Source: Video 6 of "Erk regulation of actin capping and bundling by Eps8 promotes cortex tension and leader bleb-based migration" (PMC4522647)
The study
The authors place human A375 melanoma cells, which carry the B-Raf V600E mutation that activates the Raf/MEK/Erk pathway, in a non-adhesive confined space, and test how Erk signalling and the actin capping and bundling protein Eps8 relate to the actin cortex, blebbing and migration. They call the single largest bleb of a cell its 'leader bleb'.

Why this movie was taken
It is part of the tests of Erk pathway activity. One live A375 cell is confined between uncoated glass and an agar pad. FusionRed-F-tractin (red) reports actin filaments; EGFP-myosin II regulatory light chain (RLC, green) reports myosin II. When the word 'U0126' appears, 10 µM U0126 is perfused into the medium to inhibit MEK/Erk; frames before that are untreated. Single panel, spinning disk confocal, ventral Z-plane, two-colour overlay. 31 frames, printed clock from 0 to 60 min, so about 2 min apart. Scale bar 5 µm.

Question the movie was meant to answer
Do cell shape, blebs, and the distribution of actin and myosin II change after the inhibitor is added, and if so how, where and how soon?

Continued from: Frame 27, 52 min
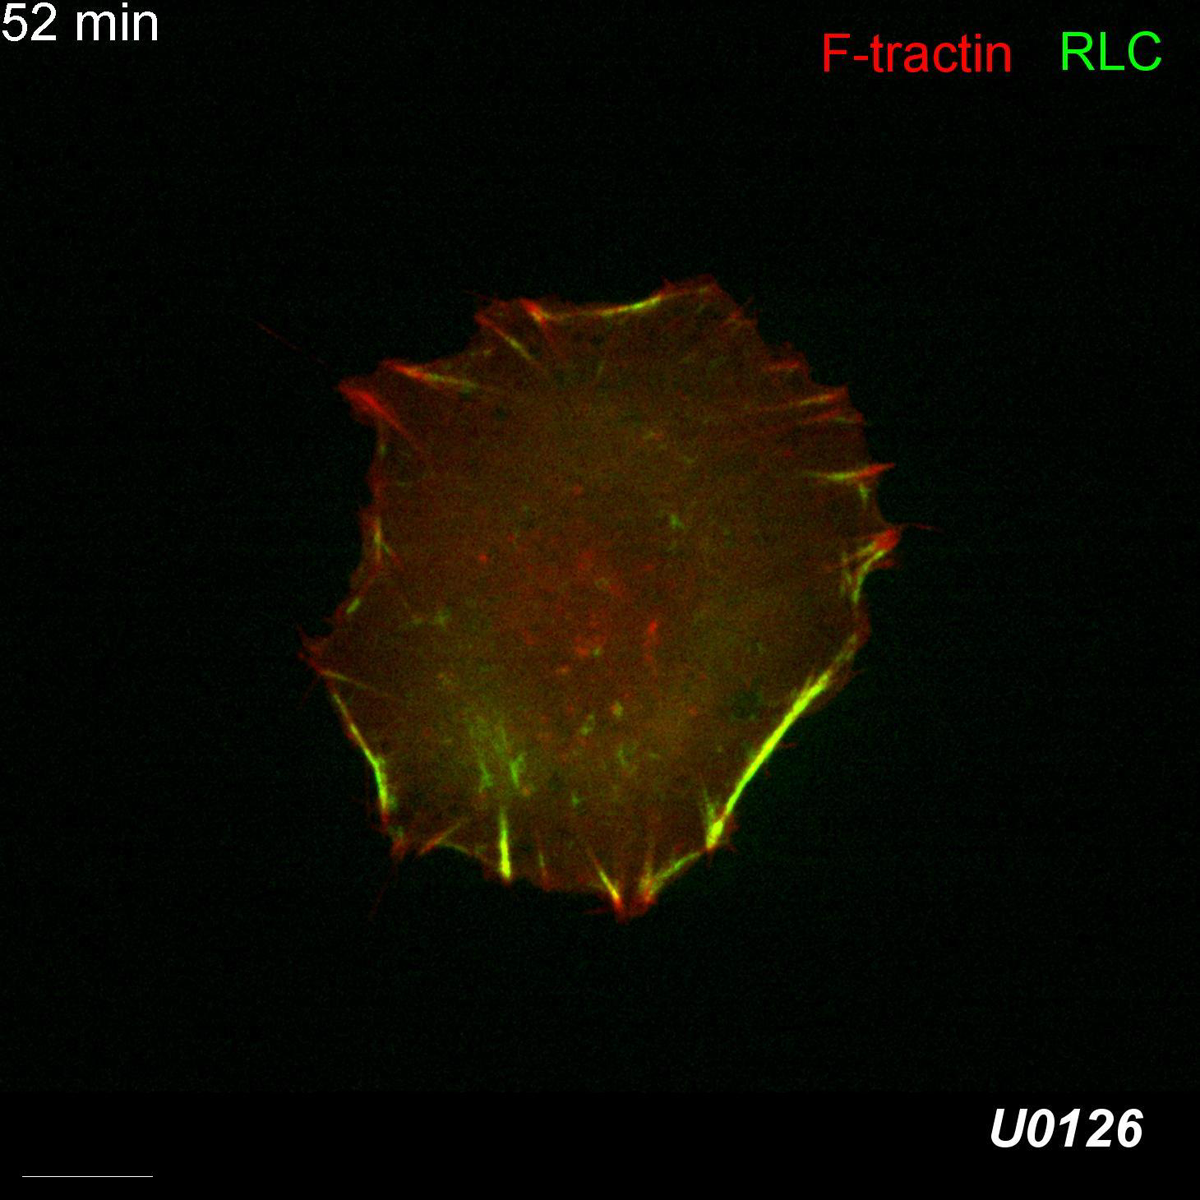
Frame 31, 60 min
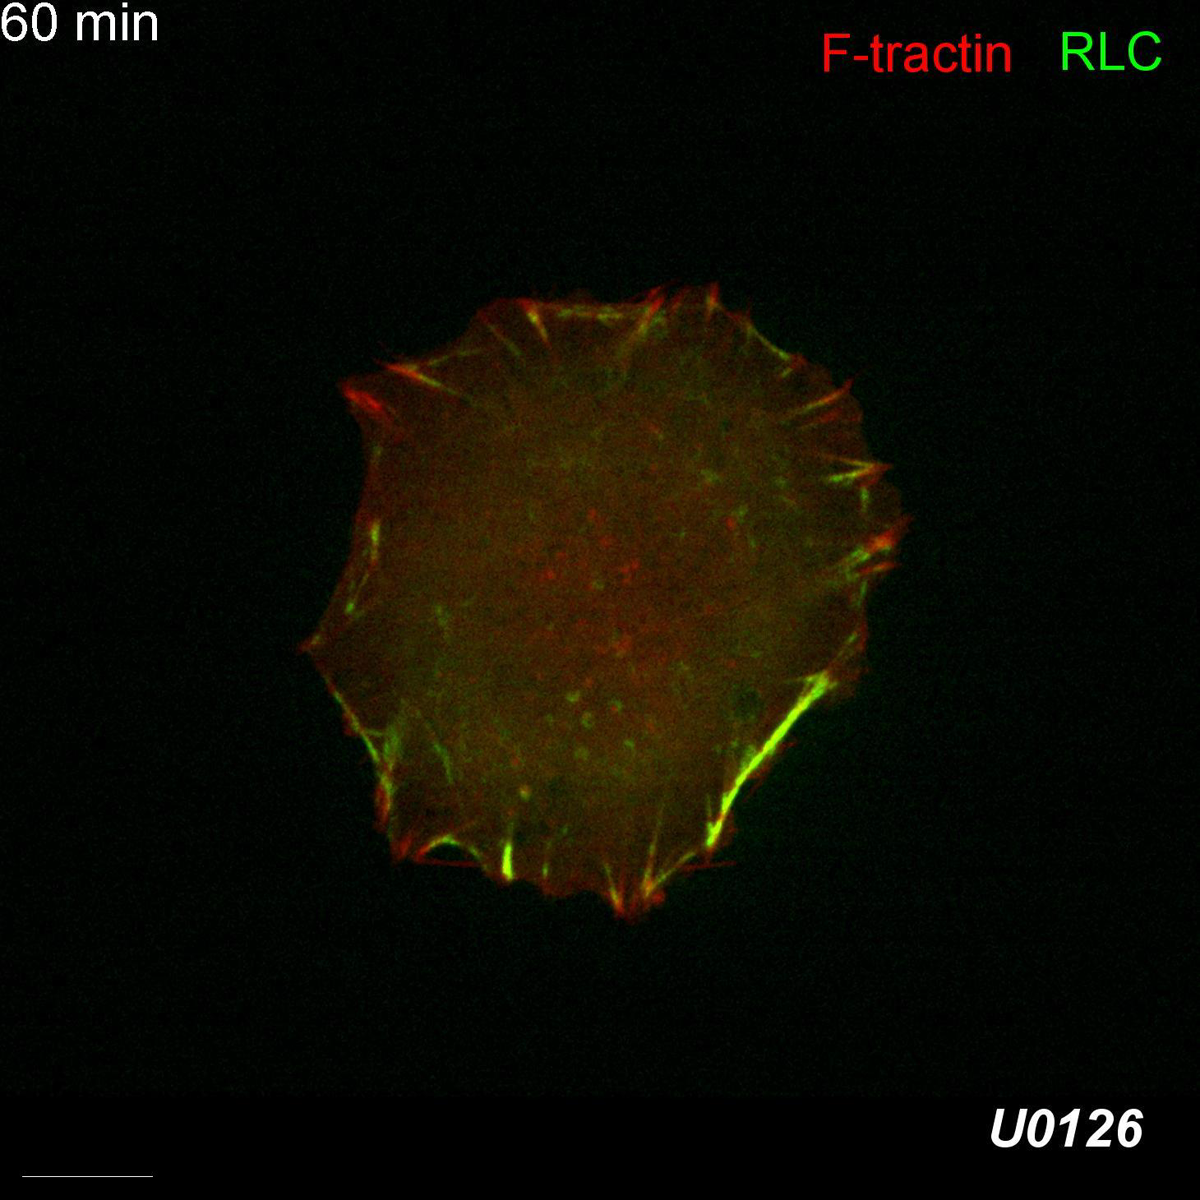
The cell ends the hour bleb-free and nearly stationary, with short-lived myosin assemblies inside and longer-lasting bundles at its edge. The RLC ribbons inward of the thick stub converge into a small star-like focus by 54 min and largely disperse by 56 min. This looks like a local contraction followed by filament disassembly, so the bundling proposed at 52 min did not produce lasting stress fibres. By 60 min RLC instead forms a diffuse patch and a few ribbons closer to the neighbouring flank margin.

Several RLC-bearing rings still cluster beneath the cell, in the region where they have recurred since about 40 min, probably as actomyosin-coated vesicles. The neck cable remains strong, but its outer extension fades. At the far end, the marginal arc loses the RLC it had gained by 52 min while thin cytoplasm lies beyond it, consistent with local relaxation and spreading.

By 54 min after U0126 appeared, bleb loss is sustained despite continued myosin assembly. Without a perfusion control or washout, this one cell cannot separate Erk inhibition from altered confinement.

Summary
In this confined cell, myosin II probably tensions the actin cortex and raises pressure, and cytoplasm escapes as blebs. From 0 to 4 min, untreated, the cell kept one F-tractin-rich leader bleb while small RLC-poor blebs formed and retracted behind actomyosin arcs. This cycling continued when U0126 was first marked at 6 min, by which time the leader bleb had just begun to shrink. Between 4 and 10 min its area fell from about 124 to 77 µm², its F-tractin dimmed, and its RLC condensed into a network with little change in total signal. By 12 min it was gone from this plane and the body footprint had shrunk to under two-thirds of its area. Blebs of 1 to 3 µm still came and went until 20 min, and ventral myosin foci dispersed between 14 and 20 min. The cell then held a scalloped outline, with actomyosin arcs and cables strung between F-tractin-rich tips that probably grip the surface. From 22 to 60 min it did not move appreciably, and its only bleb-like event was one bulge about 1 µm across at 34 min. Interior myosin repeatedly assembled and dispersed, while a cable on the former neck side persisted. Contractile machinery therefore remained after blebbing stopped.

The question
The movie answers it partly. Shape, blebs, actin and myosin II all change after U0126. The 0 and 6 min frames show a blebbing cell with a leader bleb and central myosin foci. Leader bleb shrinkage and RLC concentration, which start by 6 min and are strong at 10 min, are the first candidate response. They begin too close to the label to be assigned to the drug. Leader bleb loss is clear at 12 min, about 6 min after the label. At 36 and 60 min the cell is bleb-free, with actin in marginal spikes and fibres and myosin mostly in edge bundles. The timing fits a need for Erk activity. One cell, a short baseline, and no vehicle perfusion, washout or Erk readout leave altered confinement as an alternative. That alternative is weakened, not excluded, by the study's untreated cell on bare glass without agar, which stays small, round and blebbing for 5 min, whereas the scalloped outline here looks more like its cell on fibronectin.

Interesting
1. Marginal tips stay in place for tens of minutes on uncoated glass. The cell may have switched from blebbing to adhesion. I am moderately confident of anchorage, less so that the drug caused it. Image paxillin with interference reflection, and repeat with vehicle and on a passivated surface.

2. The actomyosin cable at the neck breaks up by 10 min, yet a cable forms on the same side by 18 min and lasts to 60 min. The former neck may leave a lasting contractile bias, or two contacts there may simply span an edge. Confidence is low. Map cable position against neck position in many cells, and laser-cut the cable to test tension.

3. Submicron RLC-bearing rings cluster beneath the cell at 60 min, and one is visible at 6 min, so U0126 need not create them. They could be actomyosin-coated vesicles or podosome-like structures. The rings are clear, but their identity is uncertain. Compare fluorescent dextran uptake with Tks5 and vinculin labelling.

